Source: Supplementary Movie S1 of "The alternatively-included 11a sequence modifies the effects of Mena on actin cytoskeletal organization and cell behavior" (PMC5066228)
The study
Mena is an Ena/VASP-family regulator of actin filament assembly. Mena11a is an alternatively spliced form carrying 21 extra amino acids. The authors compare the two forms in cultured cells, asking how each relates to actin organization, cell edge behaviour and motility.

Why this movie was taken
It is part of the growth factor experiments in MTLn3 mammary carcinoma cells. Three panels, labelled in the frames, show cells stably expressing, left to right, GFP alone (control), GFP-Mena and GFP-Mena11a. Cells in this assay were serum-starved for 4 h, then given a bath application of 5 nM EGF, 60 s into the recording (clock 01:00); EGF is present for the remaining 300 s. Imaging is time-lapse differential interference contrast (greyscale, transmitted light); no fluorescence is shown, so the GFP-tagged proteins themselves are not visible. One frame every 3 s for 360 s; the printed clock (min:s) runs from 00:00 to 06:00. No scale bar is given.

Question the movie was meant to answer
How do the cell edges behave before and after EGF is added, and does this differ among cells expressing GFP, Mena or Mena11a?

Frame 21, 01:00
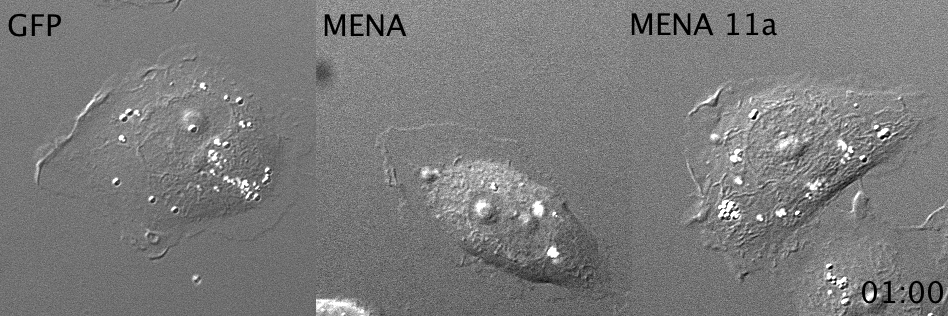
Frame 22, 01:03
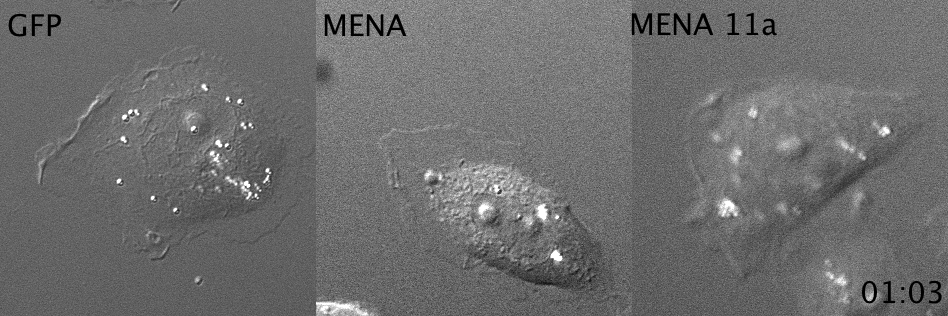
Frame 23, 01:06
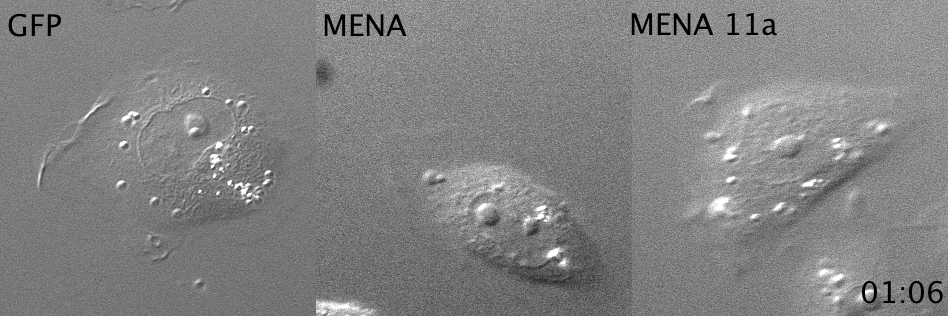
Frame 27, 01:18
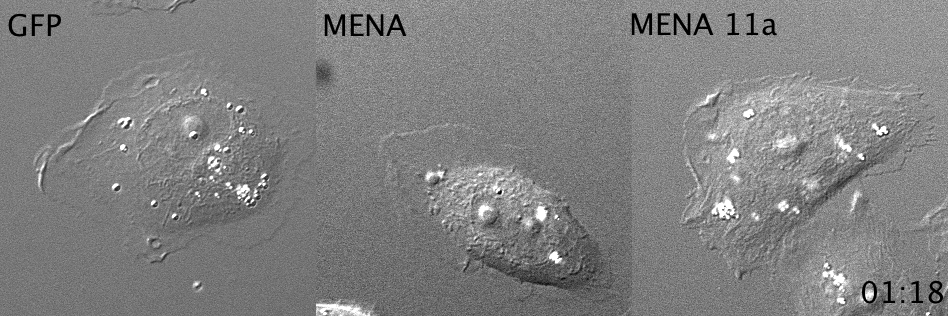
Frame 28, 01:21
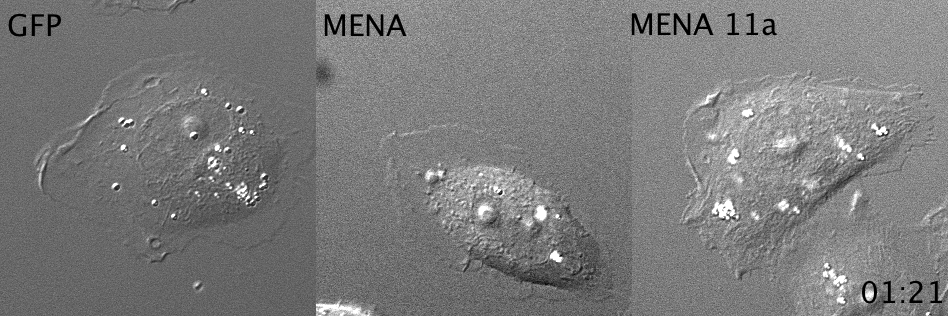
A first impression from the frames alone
A basal ruffle fragment seems to close into a persistent fluid-filled vacuole (probable macropinosome). Seen: around 01:00 the upper ridge breaks into short folds. By 01:18 one is an elongated closed loop just inside the margin, by about 01:42-01:51 it is a round ring, and it then lies at the nuclear rim until 06:00. Its DIC shading is opposite to that of the granules and nucleolus (dark where they are bright). Known: reversed DIC shear means lower refractive index than the surroundings, as in a fluid vacuole, and EGF-driven ruffles can close into macropinosomes. Inferred: the notes call this only a small closed fold, but it behaves like a macropinosome. The fold formed before EGF and rounded up as the first protrusions began, so EGF may act on closure of an existing ruffle as well as on making new ones. It shows no obvious shrinkage over about 4 min.

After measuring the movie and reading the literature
Cell-edge folds round into fluid-filled vacuoles
In one control cell, a loop already present in an edge ruffle before growth factor was added rounded up into what looks like a fluid-filled bubble that then slid along the nucleus, while a second loop in the same cell had already rounded up before the growth factor arrived.

What cannot be tested comes first: this movie has no dextran, membrane marker, z-stack or vehicle control, so sealing, fluid uptake and any effect of EGF remain inference. The evidence is two loops in one GFP cell.

A tumour cell's edge often carries standing folds, or ruffles. When ruffle walls meet and fuse they trap medium in a vacuole, a macropinosome. In DIC a watery vacuole is shaded oppositely to granules and nucleoli.

The first reader's object is real and older than reported. The loop is already an eye-shaped gap between two strands of the upper ridge at 00:00. It survives the ridge's break-up and the focus disturbance just after EGF addition, so loop and ring are one object. It stays elongated until 01:30 and rounds within about 9-12 s, as its low-index signal rises to 105-110. A reversed-polarity sphere fits it with correlation 0.83-0.88 to the end; nucleolus and granules have the opposite sign. From about 03:05 it slides some 46 px along the nuclear rim while the nucleolus drifts the other way. That favours a closed intracellular vesicle over an open fold.

The proposed role of EGF is not supported by the count. A second loop, in the lower ruffle, was triangular at 00:00 and a small round ring by 00:42-01:00, before EGF; it persisted and moved inward. So one of two loops rounded without acute EGF. Its interior became clearly low-index only later, so its sealing time is unknown. One event 30-39 s after EGF cannot show that EGF speeds closure.

On size, fitted radius rises to 5.4 px and falls to about 4.3 px. But three followed control objects drifted by about -0.4, -0.5 and +0.9 px, and 17 of 20 were lost. Shrinkage is therefore only suggestive; I can neither confirm nor reject the first reader's 'no obvious shrinkage'.

Neither Movie S2 nor the other S1 panels gave a comparable strong, long track, though brief hits occur in granule-rich cytoplasm. No isoform conclusion is possible from single cells.

The paper treats these recordings as protrusion assays; the text passages, Figs 5 and 7, Fig. S3 and the supplement mention no vacuoles. The biology is well known: vesicles leave peripheral ruffles after growth factor in fibroblasts (PMC4689489) and ruffles seal both constitutively and on stimulation in macrophages (PMC8355319). What is left is an unreported example of an ordinary process, in one MTLn3 cell.

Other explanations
1) Open dorsal pit or residual fold, never sealed (about 10% for the upper object; more open for the lower, whose low-index signal is weak until about 02:10). For: no z-stack or tracer. Against: rounding, stable reversed polarity and long independent travel. 2) Pre-existing vacuole beneath the ridge, not made from it (about 6%). For: a loop is there from frame 1. Against: in frames 1-21 its outline is the two strands of the ridge and it is elongated. 3) Different objects joined across the focus jump (about 3%). Against: visible in each of frames 22-26, within a few px. 4) Defocused granule or DIC/compression artefact (about 1%). Against: granules and nucleolus in the same frames keep the opposite sign. 5) EGF, or the disturbance of adding it, triggered rounding of a ready-made loop (about 25%, compatible with the macropinosome reading). For: timing of the upper loop. Against: the lower loop rounded without it; addition also caused defocus; no vehicle control.

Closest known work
Nearest: PMC4689489 (opened, passages): phase-contrast movies of serum-starved, PDGF-stimulated fibroblasts, defining macropinosomes as round organelles dissociating from circular or peripheral ruffles. Same: label-free ruffle-to-vesicle transition. Differs: PDGF, fibroblasts, phase contrast, many events. Left as new: only that it is seen in one EGF-treated MTLn3 cell, with one of two loops rounding before EGF. 
PMC8355319 (opened, passages): in macrophages adjacent ruffles collide and seal, also constitutively; PI3K is needed for sealing, not ruffling. Same: closure of existing ruffles, sealing separable from ruffling. Differs: cell type, 3D labels. 
PMC4310286 (opened, passages): M-CSF ruffle closure, cup closure, inward movement. 
PMC9203271 (opened, passages): macropinosomes shrink to about 20% of volume in 15 min in macrophages; also studied in EGF-treated HT-1080 cancer cells. My size data neither confirm nor exclude this. 
PMC9012786 (opened, passages): DIC imaging of EGF ruffling and macropinocytosis in A431 cells. 
PMC3801443 (opened; no match for 'macropinocyt'): by its abstract, Mena in clathrin-mediated EGFR uptake, a different route.

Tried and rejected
Shrinkage: at first I took the fall in template radius as real; the repeated control shows drifts of -0.5 to +0.9 px in 3 followed objects (17 of 20 lost), so it is downgraded to suggestive. The earlier particle focus control failed through tracker loss. First sphere fits were seeded about 10 px off the ring and discarded. Low-threshold template search gave dozens of false tracks in textured cells; the stricter threshold still gives brief hits in granule-rich cells, including five in the Mena11a panel, so absence elsewhere is only moderately secure. The random-lamella null had an outlier of 154, above the ring's usual signal, probably another structure but not checked. No duplicate frames. Pixel size is not given, so no micrometre values are claimed.

